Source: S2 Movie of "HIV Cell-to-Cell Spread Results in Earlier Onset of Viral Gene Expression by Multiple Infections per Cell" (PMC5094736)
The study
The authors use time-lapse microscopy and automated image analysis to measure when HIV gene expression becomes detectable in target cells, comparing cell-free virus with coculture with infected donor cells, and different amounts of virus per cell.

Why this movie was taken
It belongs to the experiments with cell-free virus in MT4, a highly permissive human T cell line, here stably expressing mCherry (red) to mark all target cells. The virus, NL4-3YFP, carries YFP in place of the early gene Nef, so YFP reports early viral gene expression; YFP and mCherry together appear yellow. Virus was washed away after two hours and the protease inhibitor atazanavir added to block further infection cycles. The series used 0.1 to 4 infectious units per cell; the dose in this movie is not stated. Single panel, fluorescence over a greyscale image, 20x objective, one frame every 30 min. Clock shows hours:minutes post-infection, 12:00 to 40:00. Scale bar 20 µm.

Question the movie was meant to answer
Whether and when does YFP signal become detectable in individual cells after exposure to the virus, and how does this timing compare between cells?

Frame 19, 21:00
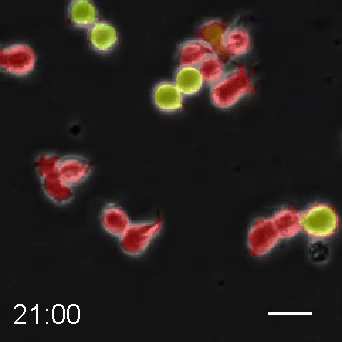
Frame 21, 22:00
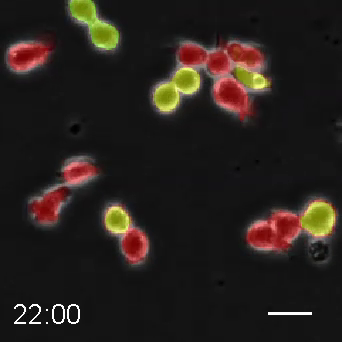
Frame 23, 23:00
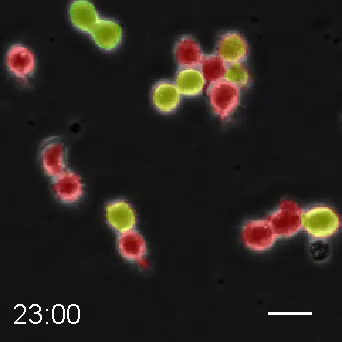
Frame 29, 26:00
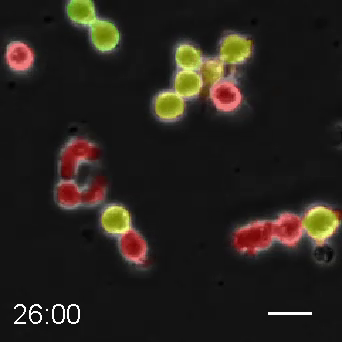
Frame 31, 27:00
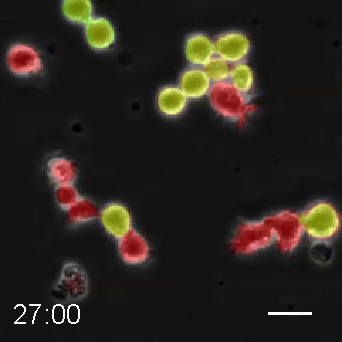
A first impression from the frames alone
Sisters born during the movie start HIV early expression about 15 hours apart while staying in contact. Frames: one daughter is YFP-positive by 21:30. Her touching sister stays mCherry-only until 36:00, is dimly positive by 36:30 and keeps rising to 40:00. Virus was washed off long before their birth, so both should trace to one mother. If they share an integrated provirus, the delay lies in chance Tat activation. If integration came after the division, it reflects late or separate integration. A third option is incomplete atazanavir block and transfer across the contact. That would need virus production plus a new infection within 15 h, shorter than the fastest onset seen here (about 17 h after cell-free exposure), though many virions passed at once might act faster.

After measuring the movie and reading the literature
Sister cells show HIV signal 15 hours apart
In one of three sister pairs that became virus-positive after being born in this movie, the two touching sisters lit up 15 hours apart; the cause is untested, but separate viral insertions are the likeliest.

What cannot be tested comes first: there are no integration sites, no raw YFP and no second MT4 movie, so the cause of this event is inference from one sister pair.

What is seen is solid. A lone MT4 cell divides at 14:30, about 12 h after virus was washed away, and its daughters stay in contact to 40:00. One goes from zero to nearly the display ceiling between 21:00 and 21:30. The other is at zero for 44 frames, first rises at 36:30 and climbs slowly. The gap is 15 h at the display threshold. Glow from the bright sister ends within a few pixels, the late signal fills the cell evenly, and two red cells elsewhere stay at zero. Negative cells are clipped, so some earlier weak expression could be hidden.

How usual is it? Of four divisions before onset, three gave expressing pairs: this one 15 h apart, one within about 1.5 h, one starting in the same frame; the fourth stayed negative. The two concordant pairs lie in a crowded cluster, and one has an inconsistent reading at 21:00-21:30.

Separate integration events are my leading account (about 55%). The mother divided when integration could still be under way, and 11 of 12 followed founders became positive, so several viruses per mother are plausible. A provirus inserted after DNA replication passes to one daughter only. Against this, a pair born at 15:30 was concordant, and the trend for late cells to rise slowly has an exception with onset at 19:30. One shared provirus with chance Tat activation remains open (about 25%): single-site reporter clones can split, though that was measured after weeks.

Passage of virus between sisters is unlikely, not excluded. Two of three red cells in long contact with bright cells turned on late, but others did so without long contact, the drug cut MT-4 coculture spread about a thousandfold, and 15 h is shorter than the earliest onset here, 17:30.

The source paper says it did not track individual cells; its plots of this experiment, Figs 3A and 4B, show population fractions only. With a fitted SD near 5 h, two independent events 15 h apart would be about two standard deviations of a difference: uncommon, not strange. The nearest paper opened, PMC2607019, shows on-off splitting in clones but no watched sisters. What is left as new is one directly watched case, a reason to count sister pairs at low dose.

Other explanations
1. One shared provirus activated at different times by chance (about 25%). For: single-site Tat-feedback clones can split into Off and Bright cells (PMC2607019). Against, weakly: two concordant expressing pairs here and the 30-fold difference in rise. The 1.77% bifurcation figure in that paper is a four-week clonal measure and cannot be applied directly to the first day.
2. Similar onset hidden by the detection floor, B expressing weakly for hours (about 8%). The straight rise extrapolates to about 35:30, so 15 h hidden would need a change of slope; not excluded without raw YFP.
3. New infection of B by A (about 5%). For: continuous contact; another late cell, at the bottom of the central cluster, also sat against bright cells before its 29:00 onset, so 2 of 3 red cells in long contact with bright cells turned on. Against: 1 of those 3 never did; at least 3 late cells (the left pair and the lone cell) turned on without long contact; ATV cut MT-4 coculture spread about 1000-fold (S3B); 15 h is shorter than the earliest onset here, 17:30.
4. Transfer of YFP or a residual bridge (about 4%). For: a process of the left pair touched A at 27:00, just before that pair's 27:30 onset. Against: in B, 15 h at zero beside a saturated cell, then even filling with no contact gradient; the lone cell rose with no visible neighbour.
5. Bleed, drift or mistracking (about 3%). Against: profiles, flat controls, isolated lineage.

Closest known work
Nearest opened: PMC2607019 (passages). Same: cells sharing one HIV-promoter integration site can differ in being on or off. Differs: minimal Tat-feedback vector, flow cytometry after weeks, no tracked sisters. Left as new: one directly watched sister pair with a 15 h gap in the first 40 h of infection.
PMC5094736 (opened; source): same experiment, heterogeneous onset, virus-by-virus stochastic timing; no lineages.
PMC4934743 (opened by passages): subclones keep the parental HIV expression profile; no sister imaging.
PMC5513547 (opened by passages): modelled integration kinetics in patients.
PMC9426465 (opened by passages): integration site and transcription state; no lineage result in passages read.
PMC6781911 (not opened; abstract): hypothesis that only a small fraction of an infected clone is activated while most stay latent despite division.
Recalled, not found by search: older work that retroviruses integrate into post-replication DNA, leaving one daughter without the provirus. A lead only.

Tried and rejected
Mistaken sisters: rejected. Halo or bleed: rejected. Global drift: rejected.
Measurements with problems or against the reading: automatic tracks merged in the cluster, in the left pair and in the two right red cells, so the left-pair trace in a check is one cell, not two; the right red cells were checked by position in frames 31, 37, 45, 50, 57 and by eye. In the 15:30 pair one daughter reads 50 at 21:00, no cell is positive there at 21:30, then 10 and 122 at 22:00; moving cells and crowding make its 1-1.5 h gap approximate. The 21:00 pair starts together at 23:30 but rises about twofold differently (20, 51, 94 against 14, 26, 51).
S1 as replicate: wrong reporter and unclear kinship. Eight searches found no tracked-sister HIV onset study; they cover titles and abstracts only.

